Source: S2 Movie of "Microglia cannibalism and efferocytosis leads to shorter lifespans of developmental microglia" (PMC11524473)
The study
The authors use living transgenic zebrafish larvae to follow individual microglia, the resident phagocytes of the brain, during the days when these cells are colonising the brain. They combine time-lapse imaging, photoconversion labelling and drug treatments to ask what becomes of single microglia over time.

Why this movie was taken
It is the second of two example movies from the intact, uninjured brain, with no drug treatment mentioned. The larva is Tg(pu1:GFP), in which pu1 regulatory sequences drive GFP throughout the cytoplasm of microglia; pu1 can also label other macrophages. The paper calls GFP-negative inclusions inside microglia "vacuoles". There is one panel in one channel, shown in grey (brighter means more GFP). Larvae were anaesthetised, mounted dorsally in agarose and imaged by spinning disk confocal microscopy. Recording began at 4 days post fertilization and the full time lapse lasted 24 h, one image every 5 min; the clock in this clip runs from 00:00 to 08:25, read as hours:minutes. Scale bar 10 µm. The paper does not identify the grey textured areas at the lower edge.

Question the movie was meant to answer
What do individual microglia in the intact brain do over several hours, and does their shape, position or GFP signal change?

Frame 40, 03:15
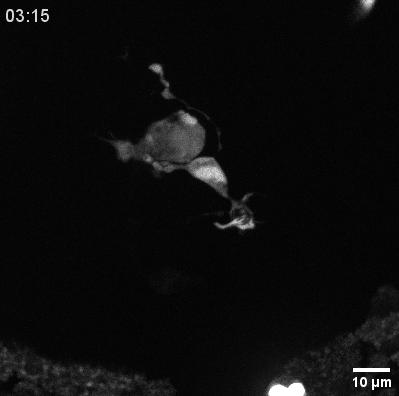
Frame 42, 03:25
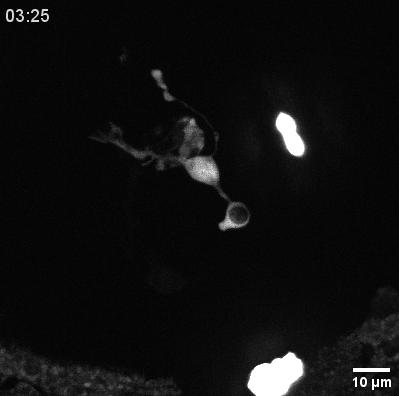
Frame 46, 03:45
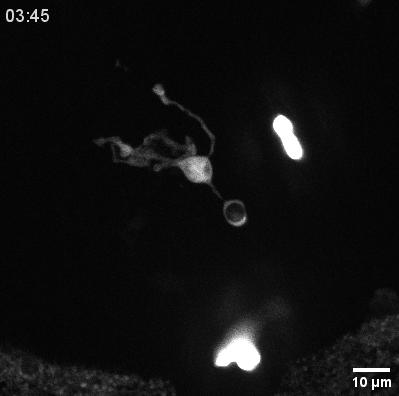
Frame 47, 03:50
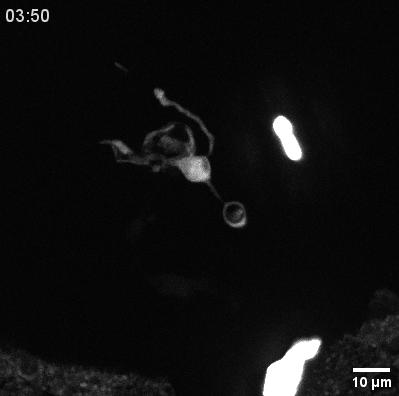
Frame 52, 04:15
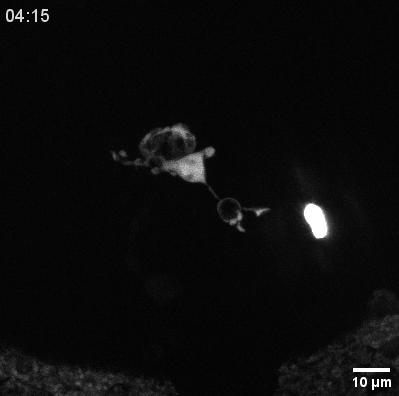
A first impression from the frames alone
The surviving microglia wraps the vacated space within minutes, possibly cannibalising its neighbour. Seen: within 5-10 min of the loss, a GFP rim joined to the lower soma outlines a roughly 15 µm space matching the lost body. It folds, reopens as a near-closed cup at 03:50 and re-forms at 04:15. Established: microglia engulf dead cells. Inference: the enclosed object may be the GFP-depleted corpse, so one microglia may clear another. The fit in size, place and timing is better than for the other cups, but no labelled corpse is seen entering and similar cups later form all round the cell.

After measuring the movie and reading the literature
A microglia wraps its burst neighbour's vacated site
In one filmed event, when a microglia in a living fish brain burst, the neighbour already touching it outlined the space it left within about ten minutes, but swallowing of the remains was not seen.

The decisive test, labelled dead-cell material inside the survivor, is impossible in this single-colour movie, so cannibalism of this cell is inferred, not shown. What follows is one event.

Two microglia lie side by side in an uninjured larval brain. The lower touches the upper early on and sends thin processes round it from frame 28. The upper cell swells to about 15 um equivalent diameter, its GFP dilutes, and about 70% of its signal goes in one five-minute step between frames 41 and 42. No splice or focus jump is seen there. It fits the rounding-up and burst that the authors call necroptotic.

The first reader's observation holds for the first minutes. At frames 43-45 a GFP sheet joined to the lower soma touches every sector of the dead cell's outline, far more than the same outline placed on the other side of the soma. It then folds, reopens and re-forms.

Several results limit it. From frame 46 an overlapping outline turned by 45 degrees scores as well or better, so an exact match is not shown after that. The interior is partly GFP-positive, most clearly at frames 42, 45 and 47, and one colour cannot say whose GFP that is. Contact precedes death, so the first rim may have been there already, hidden by the dying cell. Coverage falls by frame 59 but returns at 61, 68 and 70-71, and other places score as high later. The soma does not brighten and no matching vacuole is seen entering it. Zebrafish microglia abort about 40% of their cups on dying neurons, so a cup is evidence of an attempt, not a meal.

Other movies give a mixed count. Of five independent deaths I could score, two were wrapped within about 20 minutes (this one and S5) and three were not within about 50 minutes (S6). One of those three, shown in S1, was reached after about two and a half hours. In S5 unconverted processes loop the site after the photoconverted cell loses its label, but I measured no red transfer to the neighbours.

The idea is not new: microglia eating dead microglia is the source paper's title result, and this movie is captioned as death with quick debris removal. Supplementary Figs S1 and S3 were unavailable, and Figs 2 and 4 were checked by legend only. I found no description of the cup's contact before death, reopening or uncertain completion. I put about 60% on the cup targeting the corpse and about 25% on substantial ingestion in this clip. It is detail on a reported process, so the score is low.

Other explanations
(1) Ordinary surveying ruffles or cups on nearby apoptotic neurons (about 25%). For: similar cups before and after at other sites, and the overlapping rotated outline does as well from frame 46. Against: the whole outline is filled at 43-45, directly after lysis.
(2) Processes already draped over the cell and only unmasked when its GFP was lost. Very plausible for the first rim; compatible with an engulfment attempt but removes the claim that wrapping began after death. Cannot be tested: the dying cell's own GFP hides that region before frame 42.
(3) Dead cell's shell or last GFP pocket (about 15% as sole explanation; likely for part of frame 42, where the crescent's mean, 67, matches the cell's 63). Against: continuous with the survivor's soma and remodels for over an hour.
(4) The neighbour caused the death: one event cannot test it; S6 cells burst with no visible wrapping neighbour.
(5) Focus, drift, bleaching or display artefact: not supported.

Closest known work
Nearest: PMC11524473 (source, opened): microglia clear dead microglia, with labelled transfer in other animals. Left as new: only the cup sequence in this one event. PMC11527359 (opened): primer restating that burst microglia are 'rapidly engulfed and removed by neighboring microglia'. PMC9674339 (opened in part): zebrafish microglia start about 10 cups per hour on apoptotic neurons, about 40% abort, one engulfed at a time; same behaviour, neuronal target. PMC9592609 (opened in part): in adult mouse, astrocytes clear microglial debris and microglia almost none; opposite result, other age and species. PMC6796833 (search result only): necroptotic cells are efficiently engulfed by phagocytes.

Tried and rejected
GFP gain in the survivor soma: none, but a weak test, since GFP is lost before uptake. Red transfer to S5 neighbours: none by a coarse overlay measure; the later red rise at the site follows the cyan signal and was not counted. Rotation control: separates the dead site from the far side of the soma but not from the overlapping +/-45 degree positions, so the earlier claim of an exact match lasting 70 min is dropped. Rapid wrapping as a general rule: rejected, 3 of 5 scorable deaths lack it. The outline score could not be applied before death because the dying cell fills the site.

